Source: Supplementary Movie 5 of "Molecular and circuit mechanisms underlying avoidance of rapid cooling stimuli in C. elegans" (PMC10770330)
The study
The authors cool worms with a Peltier device within the physiological temperature range, score their locomotion, and image calcium in single neurons to find which cells and connections take part in the response.

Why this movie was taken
AIZ is a first-layer interneuron, and earlier work reported calcium activity in both its cell body and its axon. Here both are recorded together, in one focal plane, in a wild-type day 1 adult glued to an agar pad in buffer. AIZ expresses the calcium sensor GCaMP6f (brighter when calcium rises), shown in false colour, apparently from green (dim) through purple to orange-white (bright); no colour key is given. Dashed red outlines mark the nerve ring (axon) and the cell body. The inset plots temperature against time: 20.5 °C at first, then from about 5 s a fall at 2.7 °C/s to about 15 °C, then held. The yellow text gives the current cooling rate. The printed clock runs from 0 to about 50 s. 40x objective; no scale bar.

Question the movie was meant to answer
Does calcium in the AIZ cell body and axon change around the temperature step, and how do the two compartments compare?

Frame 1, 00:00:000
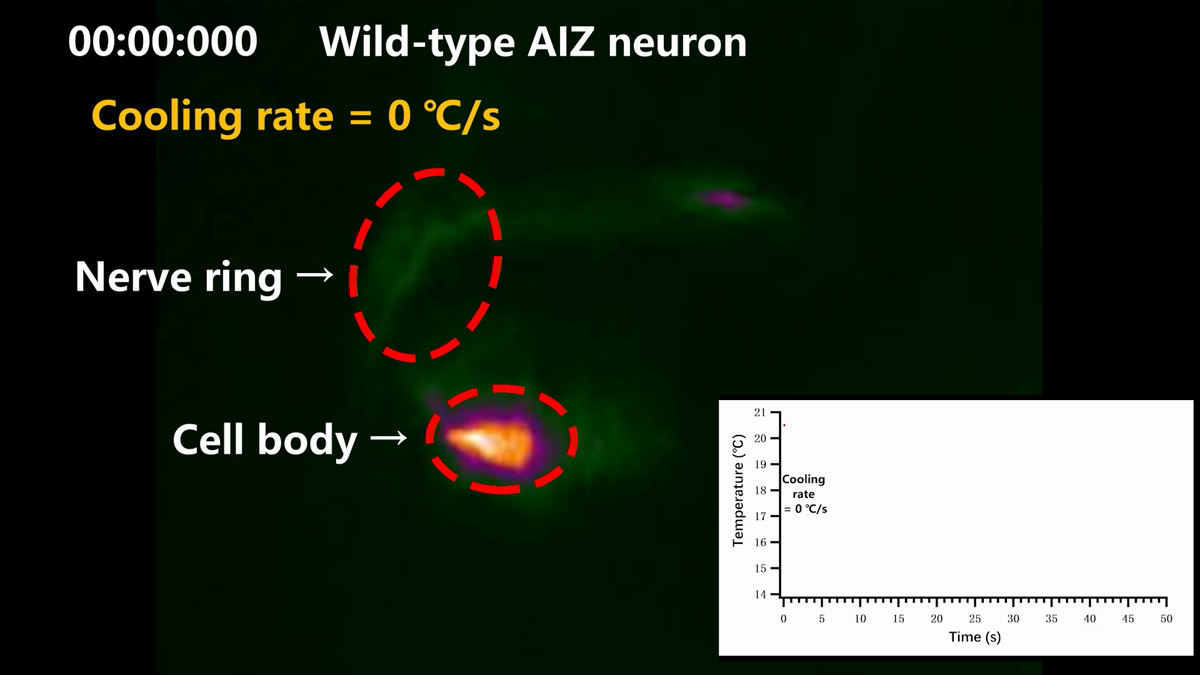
AIZ is one of a left-right pair of head interneurons that gather synaptic input from sensory neurons and other interneurons and pass it toward circuits for turning and reversal. Its cell body lies beside the nerve ring, the worm's main neuropil, and its process enters the ring to make and receive synapses. In classical thermotaxis work, AIZ sits downstream of the thermosensory AFD-AIY pathway and promotes movement toward cold. Many C. elegans neurons signal with graded potentials, and calcium can change separately in the soma and in stretches of axon, so the cell body may not report what the synaptic region is doing. The coming 2.7 °C/s fall tests whether rapid cooling changes calcium in each compartment.

Now the worm is held at about 20.5 °C, and AIZ is at its starting level. The tapered soma shines strongly while the axon is a faint, bent strand in the ring. This contrast need not mean higher somatic calcium, because the thick soma holds far more GCaMP6f than a thin neurite; each compartment must be judged against its own baseline. One frame cannot show whether that baseline is steady. A small bright spot beyond the ring, outside both outlines, is unidentified, perhaps another expressing cell.

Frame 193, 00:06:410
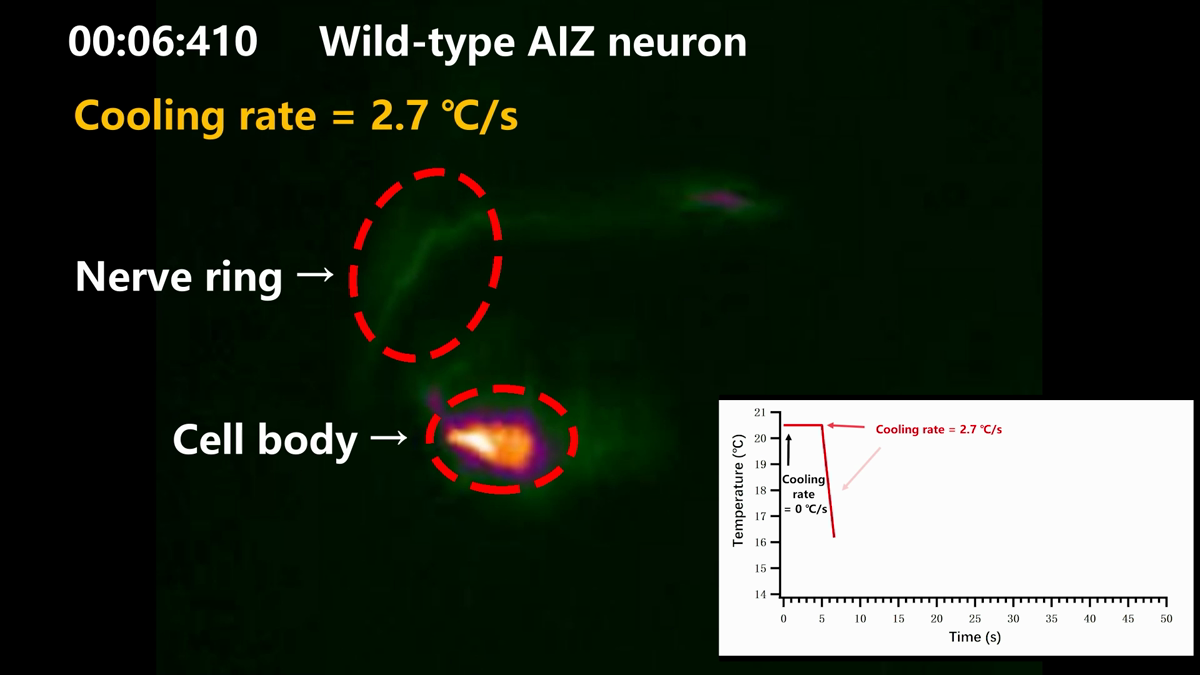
AIZ shows no clear calcium response yet, although the worm has cooled for about 1.4 s, from 20.5 °C to roughly 16 °C. The soma held a fairly steady level through the five seconds at constant temperature, which gives it a usable baseline, and has not brightened as a whole since cooling began. The unidentified spot beyond the ring is less steady: it was already dimming at 20.5 °C, so bleaching or slow focus drift acts here before any cold.

The axon now stands out as a slightly sharper strand in the nerve ring, but this sharpening started before the temperature fell. The stub of neurite leaving the soma also became crisper, so a small shift in focus explains it better than calcium entry caused by cooling.

As an interneuron, AIZ probably has to wait for sensory neurons to detect the fall and pass it on, and graded input may need to build up before calcium channels open. GCaMP6f also lags calcium somewhat, so a response just starting could still be hidden in either compartment.

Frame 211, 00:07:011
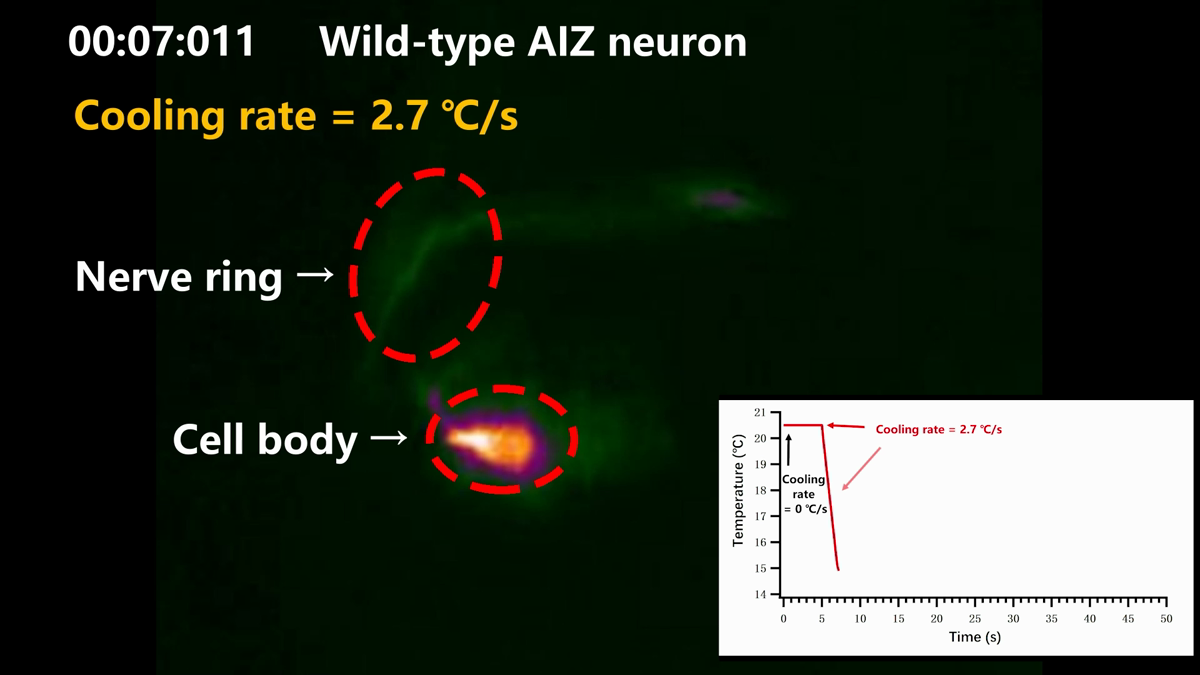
AIZ still shows no clear calcium response in either compartment, even though the worm has now cooled to just under 15 °C, near the bottom of the ramp, after roughly 2 s of cooling. The soma keeps about the same overall GCaMP6f level, with only a slight reshaping of its brightest part. The axon remains a faint strand in the nerve ring, with no brightening or dimming that stands out from its small frame-to-frame changes.

This flat signal across a fall of about 5.5 °C suggests that cold itself, acting on the sensor or on AIZ's resting calcium, has little immediate visible effect. Opposing effects could still cancel, and small changes would be missed by eye. The steep fall is ending, so upstream neurons that detect the rate of cooling should soon lose their drive. Any later AIZ signal would therefore probably reflect slow synaptic build-up, persistent circuit activity or the new temperature itself.

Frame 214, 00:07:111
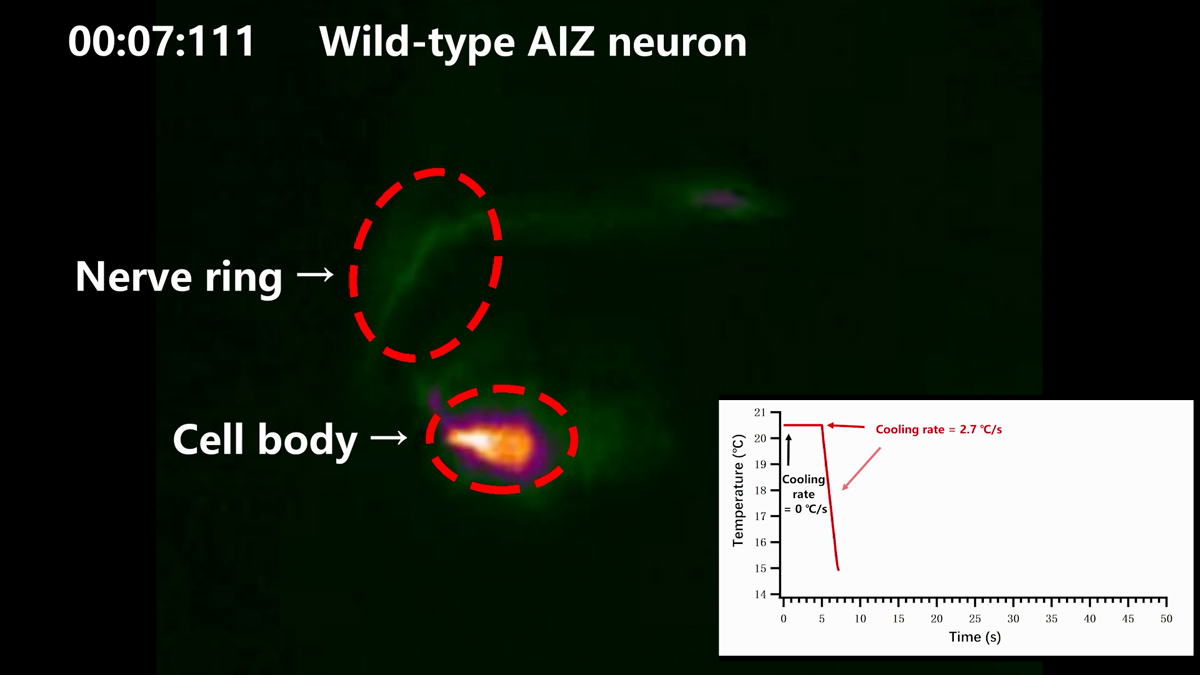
Whether AIZ changes in this 0.1 s cannot be told, because the same camera image is shown again; the movie gives only about four fresh images of the neuron each second. The unchanged soma, neurite stub and axon are therefore no evidence that calcium held still as the steep ramp ended.

The stimulus is what has moved on. The 2.7 °C/s label has gone as the plotted temperature leaves its steep slope just below 15 °C, but that only marks the end of the fast phase, not a steady temperature, and the tissue may lag the plot slightly. Sensory neurons driven by the rate of cooling should be near the end of their strongest input.

A response that starts soon could still be a delayed effect of the fall, since the signal has to cross synapses and GCaMP6f has to report it, probably more slowly in the cold. Timing alone will not separate that from a response to about 15 °C itself.

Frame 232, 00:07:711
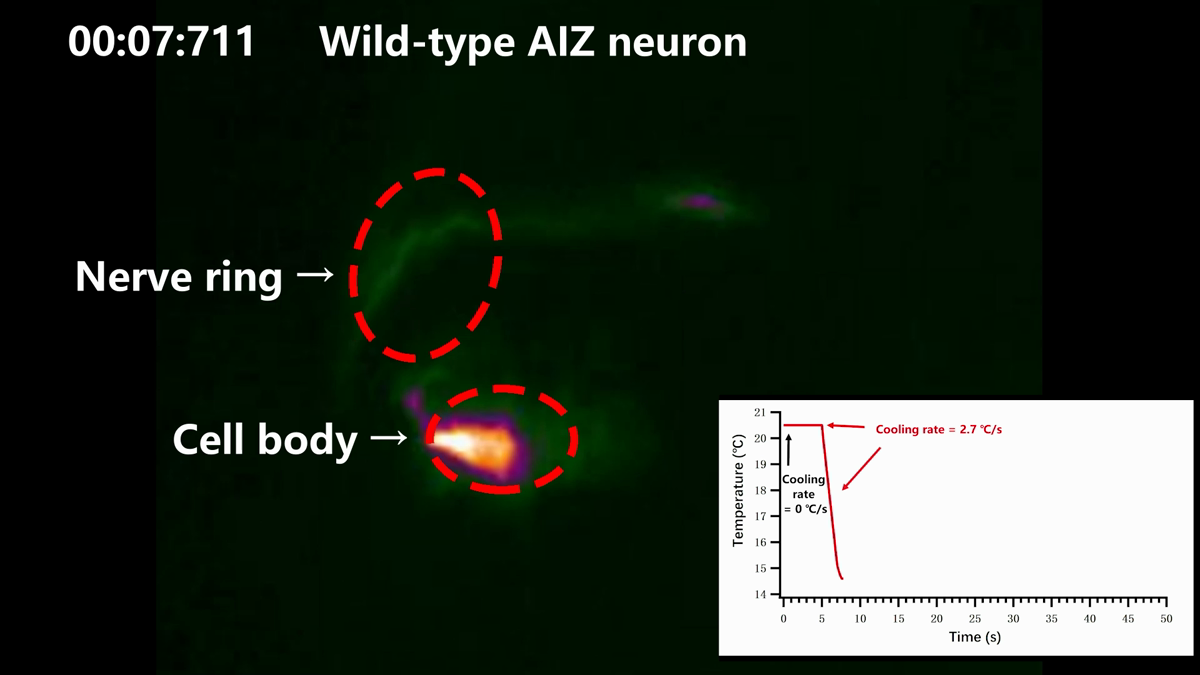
The worm's head tissue moves, and AIZ may be starting to brighten. Soma, neurite stub, axon and the unidentified spot beyond the ring begin shifting together at about 7.4 s and shift farther by 7.7 s. They move by nearly equal amounts, along the strand that joins the spot to the nerve ring, from the spot toward the ring, which is probably forward. Muscle contraction in this glued but living worm is a likely cause, though cooling could also move the agar or the optics.

The soma does not brighten with the first shift, which argues that displacement alone does not raise its signal. With the second, its most intense GCaMP6f region grows slightly and the stub stands out more. This could be the first sign of calcium entry about 2.7 s after cooling began, but the outside spot brightens too, so a change in focal plane is also possible. The axon, although displaced, shows at most a very small increase.

The plotted temperature is now at its minimum of about 14.6 °C, so weak cooling continued until this point after the steep ramp ended.

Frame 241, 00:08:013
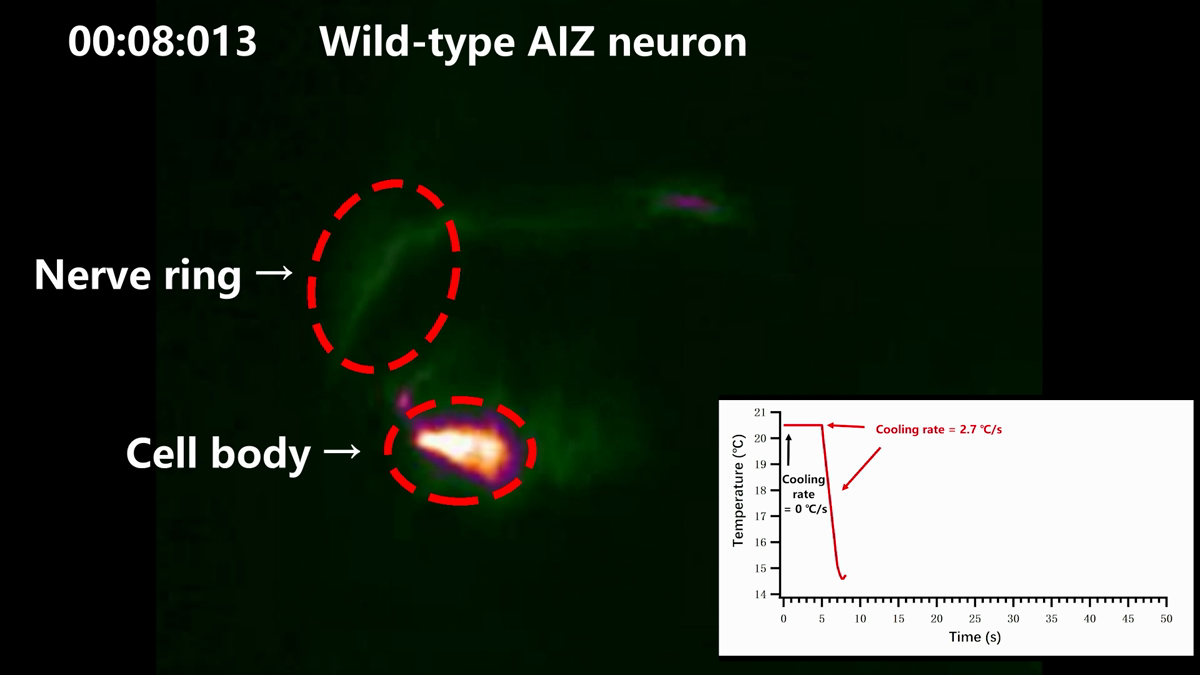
AIZ's soma is now clearly brightening, about 3 s after cooling began, and its axon has started to rise as well. Over these 0.3 s the soma's most intense GCaMP6f region spreads back through the cell, the neurite stub becomes brighter and more compact, and the axon strand in the nerve ring gains a little. No compartment visibly starts first at about four fresh images a second.

The head tissue moves forward again at the same time. Soma, axon and the unidentified spot travel almost equally, so this is mainly a shift of the whole region with little stretching inside the neuron, from head or pharyngeal muscle or from the agar or optics. The bend in the axon opens slightly, and the spot brightens a little too.

Calcium entering both compartments is the likelier reading, because soma, stub and axon all gain signal. Tilting them into focus could do some of the same, so the rise must persist once the tissue settles to count as a response.

The temperature has just passed its minimum of about 14.6 °C and rebounds very slightly, so the cooling drive has ended.

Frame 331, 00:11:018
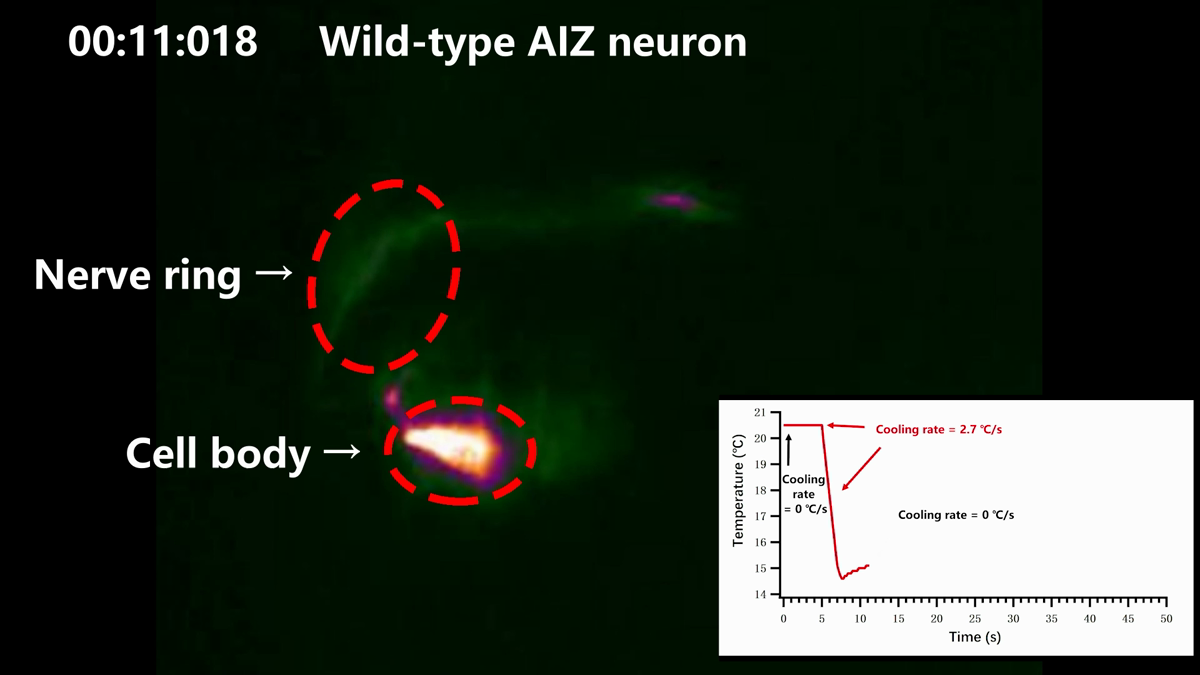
AIZ gives its main calcium signal: a strong rise in soma, neurite stub and axon together, peaking a little over 4 s after cooling began. The axon strand peaks at about 9.0 to 9.6 s and the soma at about 9.4 to 9.9 s, too close for a reliable lead. The soma's GCaMP6f signal reaches the top of the display scale, so its true peak is hidden. All then fade. By 11 s the axon has lost about half of its visible rise, while soma and stub remain clearly raised.

The head tissue shifts forward until about 9 s and then returns only partway, so focus may contribute to the rise. The unidentified spot brightens over the same seconds, which fits either a shared focus change or a calcium rise in a second neuron. But most of the displacement persists while the signal falls, which favours real calcium change.

The signal peaks after the steep fall, while temperature creeps from 14.6 to about 15.1 °C. Delayed synaptic drive from cooling seems probable, but slight rewarming or input linked to head movement could contribute.

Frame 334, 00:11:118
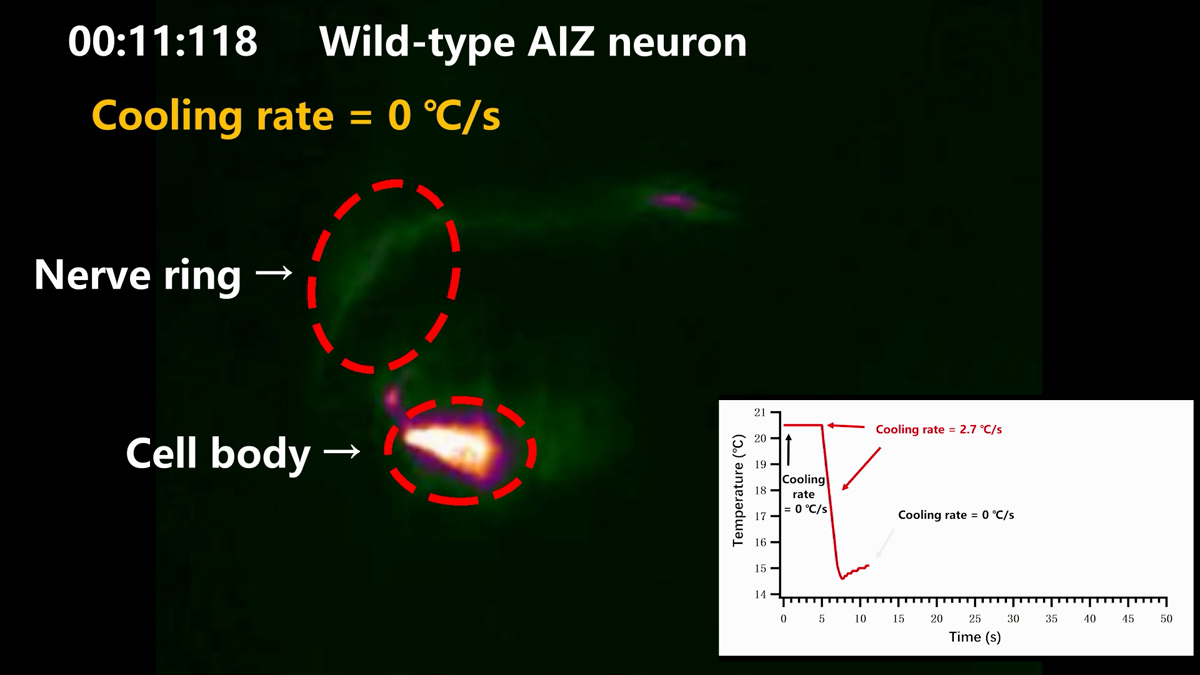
AIZ's state over this 0.1 s is not sampled, because the camera image has not been renewed. The raised soma, the still raised neurite stub and the axon strand in the nerve ring are those of the moment before, when their signal was falling from its peak, so the still picture should not be taken as a plateau.

The "0 °C/s" label that now appears does not mark a new stimulus for the worm. The plotted temperature left its steep fall about 4 s ago and has crept up to about 15.1 °C, so AIZ's thermal input is essentially the same as a moment before. Any calcium change soon after this should not be read as a response to cooling having just stopped.

What follows can help interpret the earlier rise. If both compartments settle near baseline while the worm stays near 15 °C, AIZ probably responded briefly to the change in temperature. Sustained or repeated signals would instead point to the cold itself or to ongoing circuit activity.

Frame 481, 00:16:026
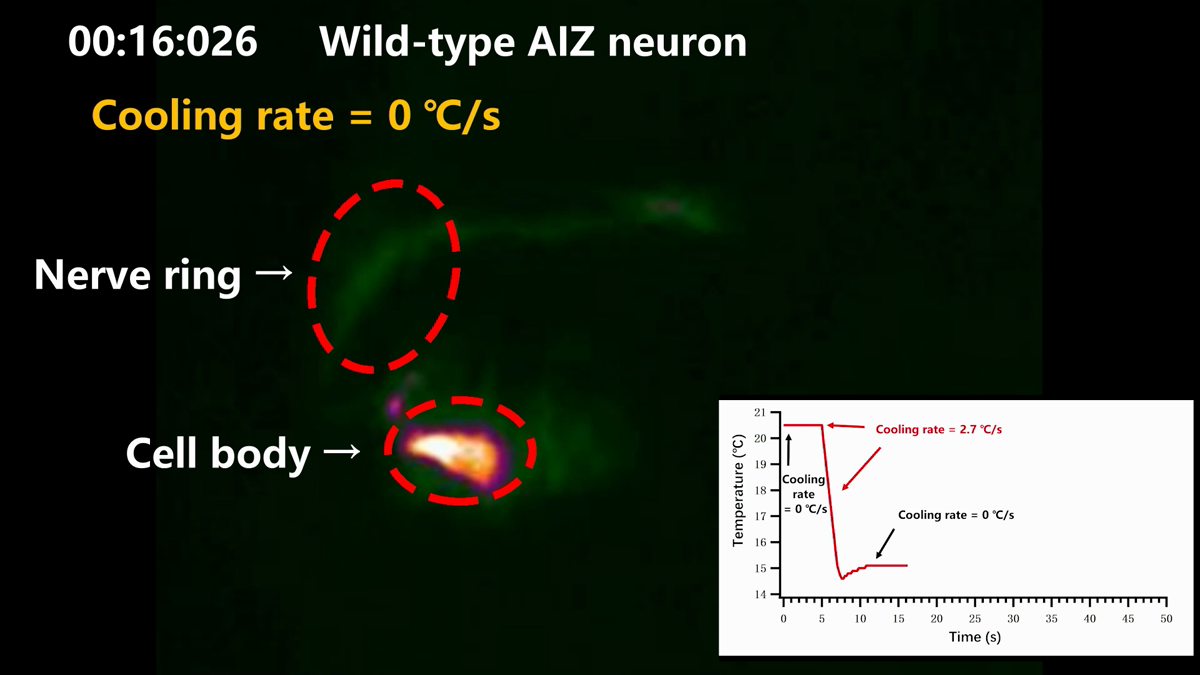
AIZ's calcium signal declines while the worm stays near 15.1 °C, with no second rise. The axon in the nerve ring falls back to its pre-cooling level by about 13 to 14 s, while the soma, losing its most intense GCaMP6f region mostly from the rear of the cell, is still somewhat above its own at 16 s. The neurite stub fades too. So the two compartments rose together but the axon seems to recover first, as expected if a thin process clears calcium faster than the bulkier soma. The axon strand also becomes broader and softer, though, so defocus may exaggerate its early return.

This decline fits a transient response to the temperature change, because the cold persists while the signal falls. Synaptic drive is probably waning while pumps clear calcium, more slowly in the cold.

The unidentified spot dims steeply too, most clearly after about 14 s, so bleaching or focus drift may add to the fall. A faint strand seems to link it to the nerve ring, so it may belong to the partner AIZ or another connected neuron and is not an independent control.

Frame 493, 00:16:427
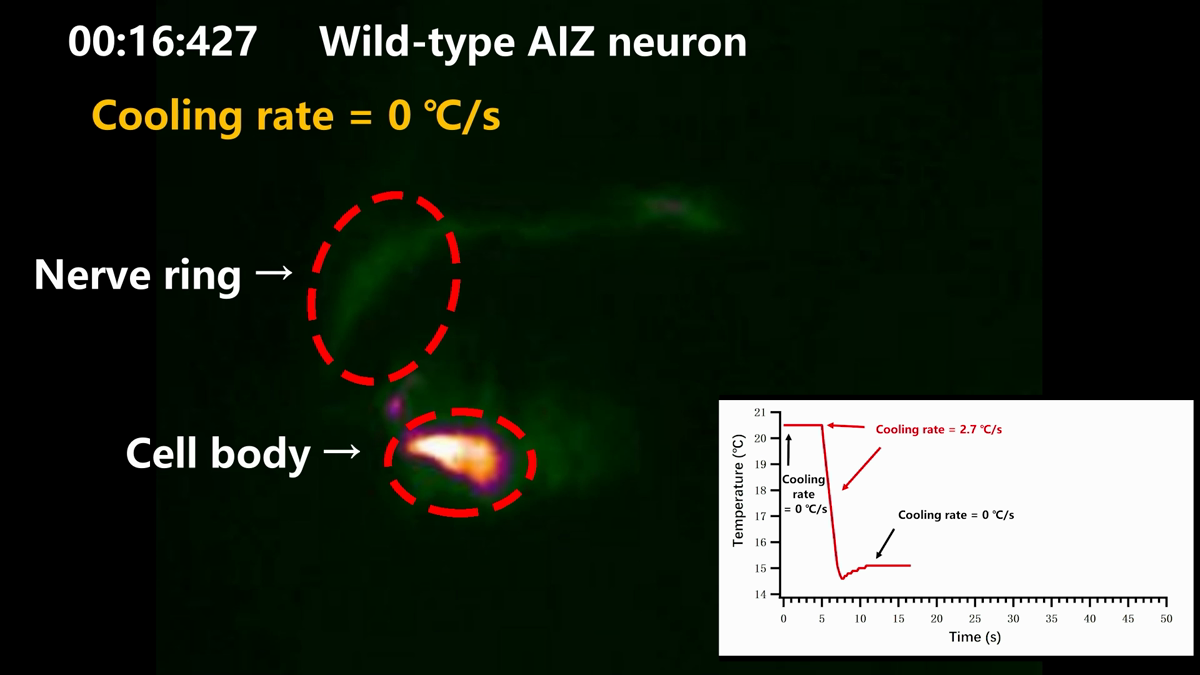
AIZ shows no visible calcium change over these 0.4 s, about 11 s after cooling began. The soma keeps its GCaMP6f level and its front-weighted bright region, the neurite stub stays dim, and the axon remains a faint, soft strand in the nerve ring. The head tissue is also nearly still: both outlines shift relative to the neuron, but soma and axon hardly move, so the redrawn outlines should not be read as a contraction or as the cell changing position.

The soma's slow decline over the previous 5 s would be barely detectable in so short a window, so this pause does not show that calcium has reached a new steady level. It does make a sudden second response unlikely here. With the worm held near 15.1 °C, steady cold is evoking no abrupt calcium signal in either compartment, and AIZ is probably still settling as calcium is cleared.

